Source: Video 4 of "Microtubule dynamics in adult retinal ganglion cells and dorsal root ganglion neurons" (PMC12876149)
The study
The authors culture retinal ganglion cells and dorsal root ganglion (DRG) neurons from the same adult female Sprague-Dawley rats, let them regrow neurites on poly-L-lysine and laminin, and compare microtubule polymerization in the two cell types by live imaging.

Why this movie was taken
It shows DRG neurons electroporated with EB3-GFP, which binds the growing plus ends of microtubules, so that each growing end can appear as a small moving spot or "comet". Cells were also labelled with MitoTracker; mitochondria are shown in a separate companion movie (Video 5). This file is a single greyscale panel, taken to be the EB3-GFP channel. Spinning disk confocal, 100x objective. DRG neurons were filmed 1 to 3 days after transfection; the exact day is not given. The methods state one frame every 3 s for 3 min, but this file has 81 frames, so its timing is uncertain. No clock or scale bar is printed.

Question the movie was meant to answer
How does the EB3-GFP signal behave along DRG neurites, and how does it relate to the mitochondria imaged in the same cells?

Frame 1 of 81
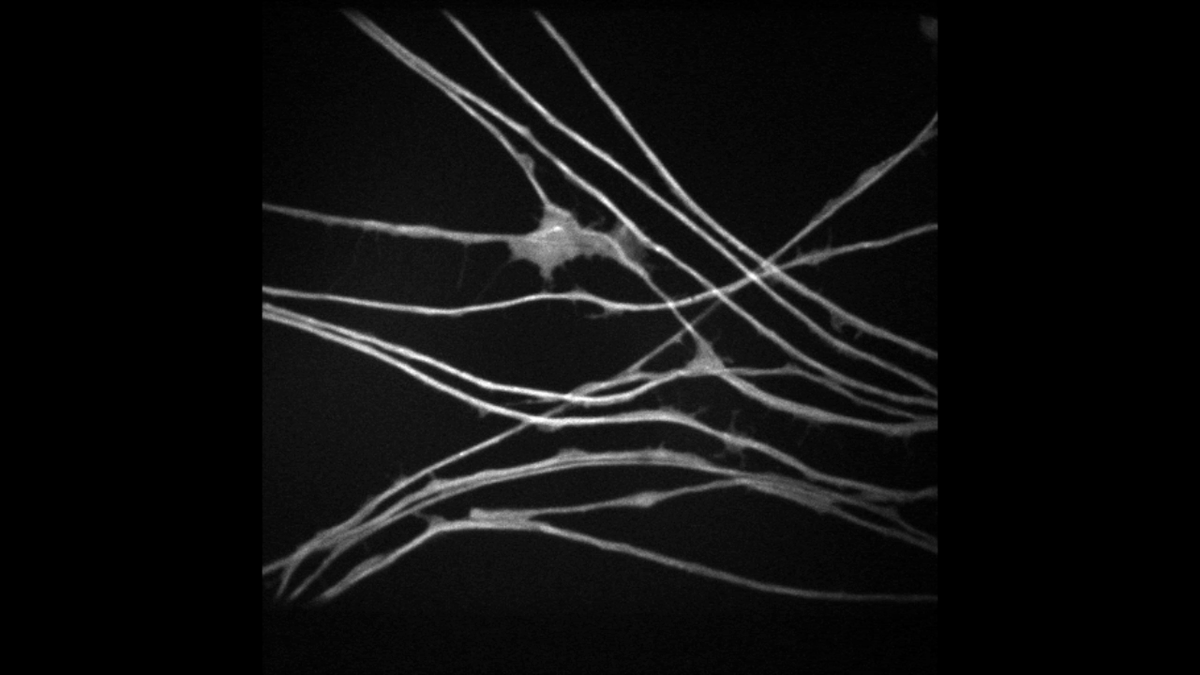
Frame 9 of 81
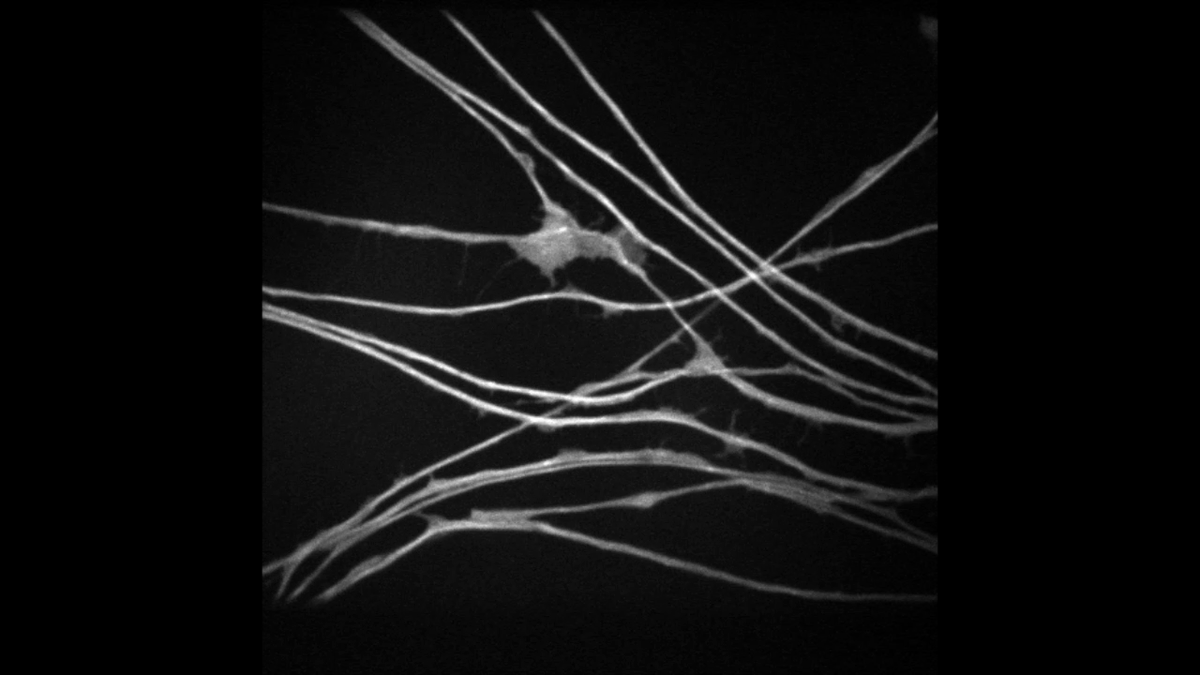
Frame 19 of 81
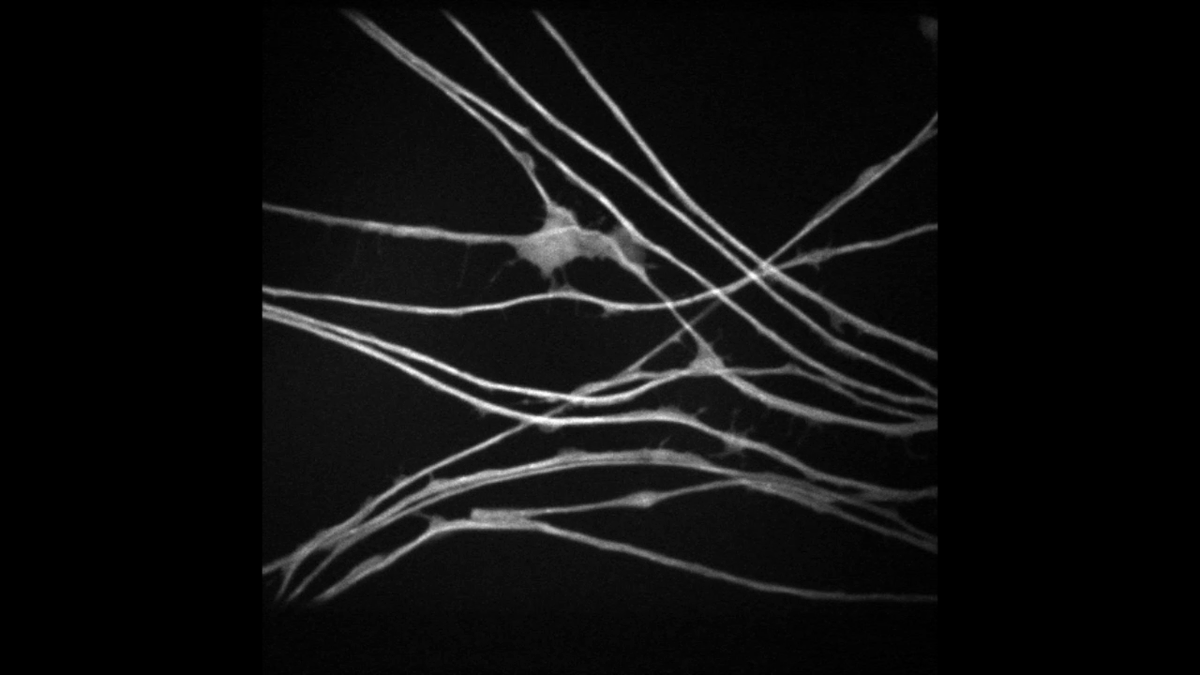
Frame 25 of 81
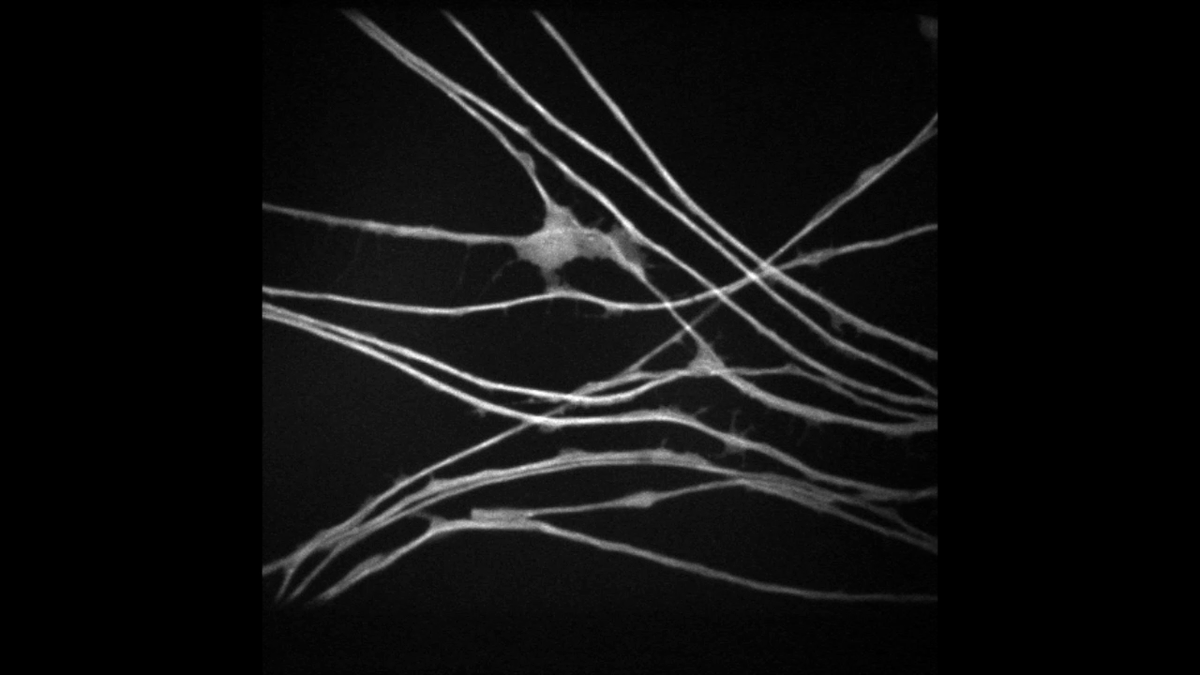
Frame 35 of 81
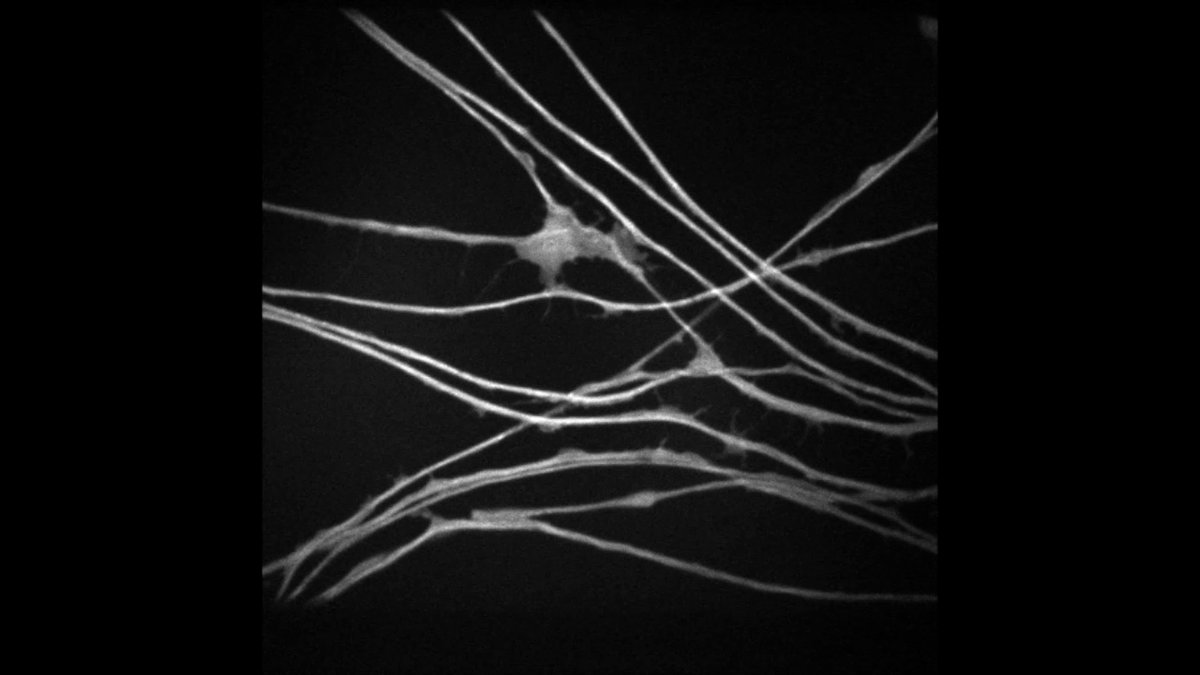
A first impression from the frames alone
Growing microtubule ends reuse one line inside the expansion and run opposite to comets in the surrounding neurites. The frames show a bright EB3-GFP streak or tip advancing toward the curved shaft in several episodes (about frames 1-5, 12-15, 28-36, 50-63), always on the same line and in the same sense. Comets followed in the straight neurites run the other way. EB3 at a moving tip is established as a marker of plus-end growth. By inference, one stable microtubule or bundle is repeatedly extended or used as a guide, and the expansion belongs to a process of opposite orientation or contains a locally reversed bundle. The notes record that a mitochondrion lies along much of the same line in the companion movie, so a shared track or an organelle-linked rescue site is possible.

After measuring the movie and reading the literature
Growing microtubules converge head-on inside one nerve-fibre swelling
In one flat swelling on cultured rat sensory nerve fibres, growing microtubule tips repeatedly advance rightward in a single narrow band, while 95 of 104 tracked tips elsewhere in the same field move leftward; which fibre the band belongs to could not be established.

What this movie cannot settle comes first: it does not show which fibre owns the rightward-growing microtubules. The left neurite that runs into the band is dim and no single comet can be picked out. A pooled correlation seemed to show growth towards the expansion, but when I added background controls, lines on one side of the neurite gave an equal or larger signal. I no longer count that test as evidence of polarity, beyond a lean in the half nearest the expansion.

What is seen is robust for this one expansion. Axons normally carry microtubules with plus ends pointing away from the cell body (established; the source reports 98% anterograde comets). Outside the expansion 95 of 104 tracks run leftward; inside, 11 of 12 run rightward. Shuffled frames yield many false tracks but no such imbalance. Kymographs show staggered rightward diagonals through the movie. A streak detector finds 8 forward and 2 backward streaks, against no forward streak in 20 shuffles. Some of the 8 are parts of the same comet, so perhaps 4-6 advances; the two backward detections mean the band is mostly, not strictly, one-way.

'One line' is really a band about 4 pixels wide, with early episodes on one side and late ones on the other, and tips overlap in time. That argues against one microtubule being rescued repeatedly, without resolving individuals. A mitochondrion lies along the band, but the brightest mitochondrion nearby gives no EB3 signal, so it is not leakage; whether the organelle matters is untested.

Comets in the right shaft mostly run into the expansion (8 streaks towards, 2 away; clearest at f9-18), though the pooled test there is inconclusive. So two opposed arrays meet. The plainest inference is a fibre from the left ending on one from the right (about 0.45). A reversed or looped bundle in one axon (about 0.35) remains close behind, since Video 6 has another expansion with mixed directions.

The paper circles this expansion in Figure 6A,B for its mitochondria alone, and analyses comet direction in another DRG field in Figure 4B. The nearest study opened, on adult DRG growth cones, reports mainly forward comets. What is left is one unreported example, n = 1, probably of an ordinary kind.

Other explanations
A) Reversed or looped bundle inside one leftward axon, about 0.35. For: comets enter from the right shaft; one comet leaves up the upper neurite (f27-36); Video 6's expansion has curved arrays and mixed directions. Against: no comet was tracked turning through the expansion; upper-neurite polarity is weak (0 streaks either way; 4 significant settings away, 1 towards).
B) One stable microtubule repeatedly rescued, about 0.08. For: same band. Against: overlapping tips and differing starts; individual microtubules are not resolved.
C) Mitochondrion-linked rescue site, about 0.07. For: a thin mitochondrion lies along much of the band; EB3 band-pass 8.0 where its signal is high, -9.9 where low. Against: that is expected if both follow one bundle; the brightest mitochondrion has no streak; starts vary. The randomised-line test for coincidence was not run.
D) Fold, focus change or bleed-through, about 0.05. Against: net advance at steady speed, shuffle null, bleed-through control. Some leftward signal on the arc at x 597-610 probably is membrane motion.
Whether one or two neurons are involved cannot be told; no cell body is in view.

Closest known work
Nearest opened: PMC6056669 (passages): EB3 comets in adult mouse DRG growth cones, 82-88% anterograde, few retrograde. Same: mostly one-way comets in a DRG growth cone. Differs: no meeting of two opposed arrays in the passages read.
PMC5397401 (passages): zebrafish sensory axons, 94-96% anterograde; after Clstn-1 loss, misoriented comets lie mostly near growth cones and branch points. Same: reversed comets at such sites. Differs: mutant, in vivo, not a sustained band.
PMC12876149 (source, opened): rare retrograde comets in DRG axons.
Abstracts only: PMC4739764 (mixed polarity early in Drosophila axons), PMC6839619 (parallel bundles and rescue at the axon initial segment), PMC8284659 (Eb1 and bundles).
Left as new: one example of a repeatedly used, mostly one-way band facing an opposed array in a regenerating adult DRG expansion. The search was short, so absence from print is not shown.

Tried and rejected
Left-neurite polarity by pooled correlation: first taken as support, now downgraded because background lines on one side gave equal or larger values and longer lags gave none (+0.002, p=0.88). Frame-shuffle null for it: SD 0.025, maximum 0.062, so the neurite value exceeds shuffling but is not specific to the neurite. Individual comets in left and upper neurites: none above threshold, though the detector finds 10-17 leftward streaks in three control neurites; a fourth control, quiet, is not significant in the block test (p=0.18). Right shaft by pooled correlation: not conclusive (10 of 18 settings positive), though streaks favour entry 8 to 2. Spot tracker: about 10 false tracks per shuffled expansion, used only for direction balance. Bleed-through, drift, repeated frames: rejected. U-turning comets: none linked. A first run of the added tests crashed and was repeated.

